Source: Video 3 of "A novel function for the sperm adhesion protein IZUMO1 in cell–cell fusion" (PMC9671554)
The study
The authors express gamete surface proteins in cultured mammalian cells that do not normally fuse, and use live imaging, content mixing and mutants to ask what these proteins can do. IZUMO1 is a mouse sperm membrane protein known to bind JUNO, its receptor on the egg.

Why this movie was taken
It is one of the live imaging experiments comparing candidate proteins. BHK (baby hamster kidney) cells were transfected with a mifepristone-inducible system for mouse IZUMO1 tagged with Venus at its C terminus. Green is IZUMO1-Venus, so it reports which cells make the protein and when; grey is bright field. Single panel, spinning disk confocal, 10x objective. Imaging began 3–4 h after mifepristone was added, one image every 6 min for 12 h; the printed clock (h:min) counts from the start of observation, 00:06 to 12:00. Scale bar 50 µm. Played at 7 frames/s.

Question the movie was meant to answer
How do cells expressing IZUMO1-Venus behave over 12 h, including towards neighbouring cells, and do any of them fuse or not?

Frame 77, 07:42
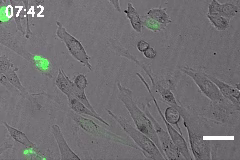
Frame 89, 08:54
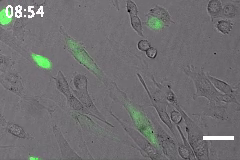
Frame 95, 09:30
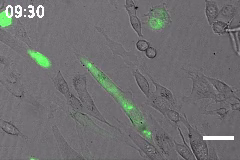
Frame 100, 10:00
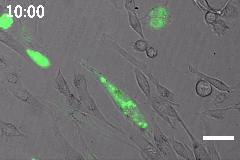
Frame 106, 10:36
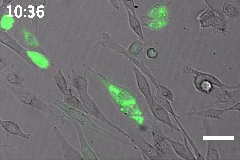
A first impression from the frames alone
Sister cells that had fully separated rejoin and very probably fuse while making IZUMO1, with no JUNO supplied. Seen: the daughters pull apart by 07:12 and a clear gap lies between them until about 08:42. Both switch on Venus, reconnect by 08:54, and form one tapered body from 09:30 to the end, with two nuclei drawing together. Known: BHK cells do not normally merge, and IZUMO1 was mainly regarded as an adhesion protein that binds JUNO. Inference: IZUMO1 on somatic cells may support membrane merger itself. This is one event, without a control or a content-mixing marker. The cells are sisters, so an unseen persistent thread re-expanding is the main rival, and tight overlap is another.

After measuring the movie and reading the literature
Separated sister cells making IZUMO1 merge again
In one pair of sister hamster cells, the connecting tail visibly broke, both cells switched on the sperm protein IZUMO1, and they rejoined into one body with two nuclei; this is the very event the source paper made the movie to show.

What the movie cannot test comes first. It has no content-mixing label, no membrane marker and no control cells, and it holds one clear event: 1 of 3 sister pairs seen making Venus rejoined, one stayed apart and one is undecidable.

That one event is real. A large cell divides near 3:24. The daughters stay linked by drawn-out tails until about frame 70; by frame 72 both tips have recoiled. At 7:48 five focal planes show them apart by what I estimate as 55 um. Both switch on IZUMO1-Venus at frames 75-76. Faint protrusions then grow inward, the green gap closes from 60 px at frame 79 to none at frame 89, and the bridge brightens while off-axis strips stay dark. The same measurement detects the thin tail of a dimmer neighbour, so the empty gap means something, though not before Venus appeared. The pair ends as one body with two converging nuclei and does not part by 12:00.

Fusion is the likeliest reading, but here it is inferred. Venus is on a membrane protein and the sisters were equally bright when they met, so 'cytoplasmic mixing' in the legend rests on shape and continuity. A bright band between the nuclei for about an hour leaves room for a contact membrane, and a thread too thin for 10x is not strictly excluded.

Cause rests on the paper's other assays. Live fusion was about 2.3% with IZUMO1 and 0.6% with RFP alone, so roughly 70% of such events would be due to IZUMO1 (my inference). Mixing of separately labelled cells rose to about 8% from 1.4%. A mutant unable to bind JUNO still fused cells, while a triple aromatic mutant did so less. Cell-cycle block did not reduce multinucleation. Against a general fusogen role, IZUMO1 cells fused with none of more than 100 oocytes.

Nothing here is new. It is the event shown in Fig. 3A and Videos 3-6, with the same times, the same sister-cell account and the same conclusion. Reviewers raised the thread and abscission rivals, and the authors replied. An earlier paper with the same assay already noted frequent daughter-cell fusion with another fusogen. Real, already reported, low further interest.

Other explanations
1) Persistent sub-resolution thread that re-expanded (about 12%). For: 10x optics, 6 min sampling, return along the old division axis, Venus off when the gap formed; reviewers raised it, and the paper's Discussion allows nanotube expansion. Against: both tips recoil by frame 72, gap about 55 um, no link in 5 planes, no axial Venus through frame 86 with a working positive control. Shared Venus onset is not evidence for a thread: another sister pair switched on at frames 100 and 102 and stayed two cells, though those two were still touching near onset.
2) Tight overlap of two unfused cells (about 15%). For: bright band at frames 95-106 could be a contact membrane; IZUMO1 collects at contacts with JUNO cells. Against: it begins as spots beside the lower nucleus and breaks up, and bright field shows one outline. Not resolved.
3) Background sister merging not due to IZUMO1 (about 30% for any one event; Fig. 3B, and 180 + 8 of 3650 myrGFP cells were multinucleate against 465 of 3205 IZUMO1 cells in Table S1).
4) Failed cytokinesis (<5%): cells drew apart and rejoined about 5.4 h after furrowing.
5) Drift, splice or display artefact (<1%): separate channels agree, no repeated frames.

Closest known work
PMC9671554 (source, opened): same event, same explanation, with controls; nothing is left as new except my measurements of the gap and bridge. PMC9187738 (opened): same live BHK assay, earlier; 'frequent fusion of daughter cells after cell division' with GCS1/HAP2, 0.6% in RFP controls; IZUMO1 there is studied for adhesion to JUNO cells. PMC10883674 (opened, passages): sperm induce JUNO-dependent fusion of somatic cells, citing the source for IZUMO1-induced fusion. PMC4660202 and PMC4910772 (search listings only, not opened): IZUMO1 dimerisation on oocyte adhesion; binucleation after division by nanotube fibres.

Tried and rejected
Green thread in the gap: none through frame 86; the same measure finds a dimmer neighbour's thin tail, but it is blind before Venus came on. Brightness equalisation as a mixing test: not usable, since brightness was converging before the bridge (22.6/33.6 at frame 80, 62.0/63.6 at 88; thresholded means, so biased). Shared Venus onset as a sign of connection: rejected. Bright band as a persisting membrane: undecidable. Other Venus pairs as repeats: none clear.

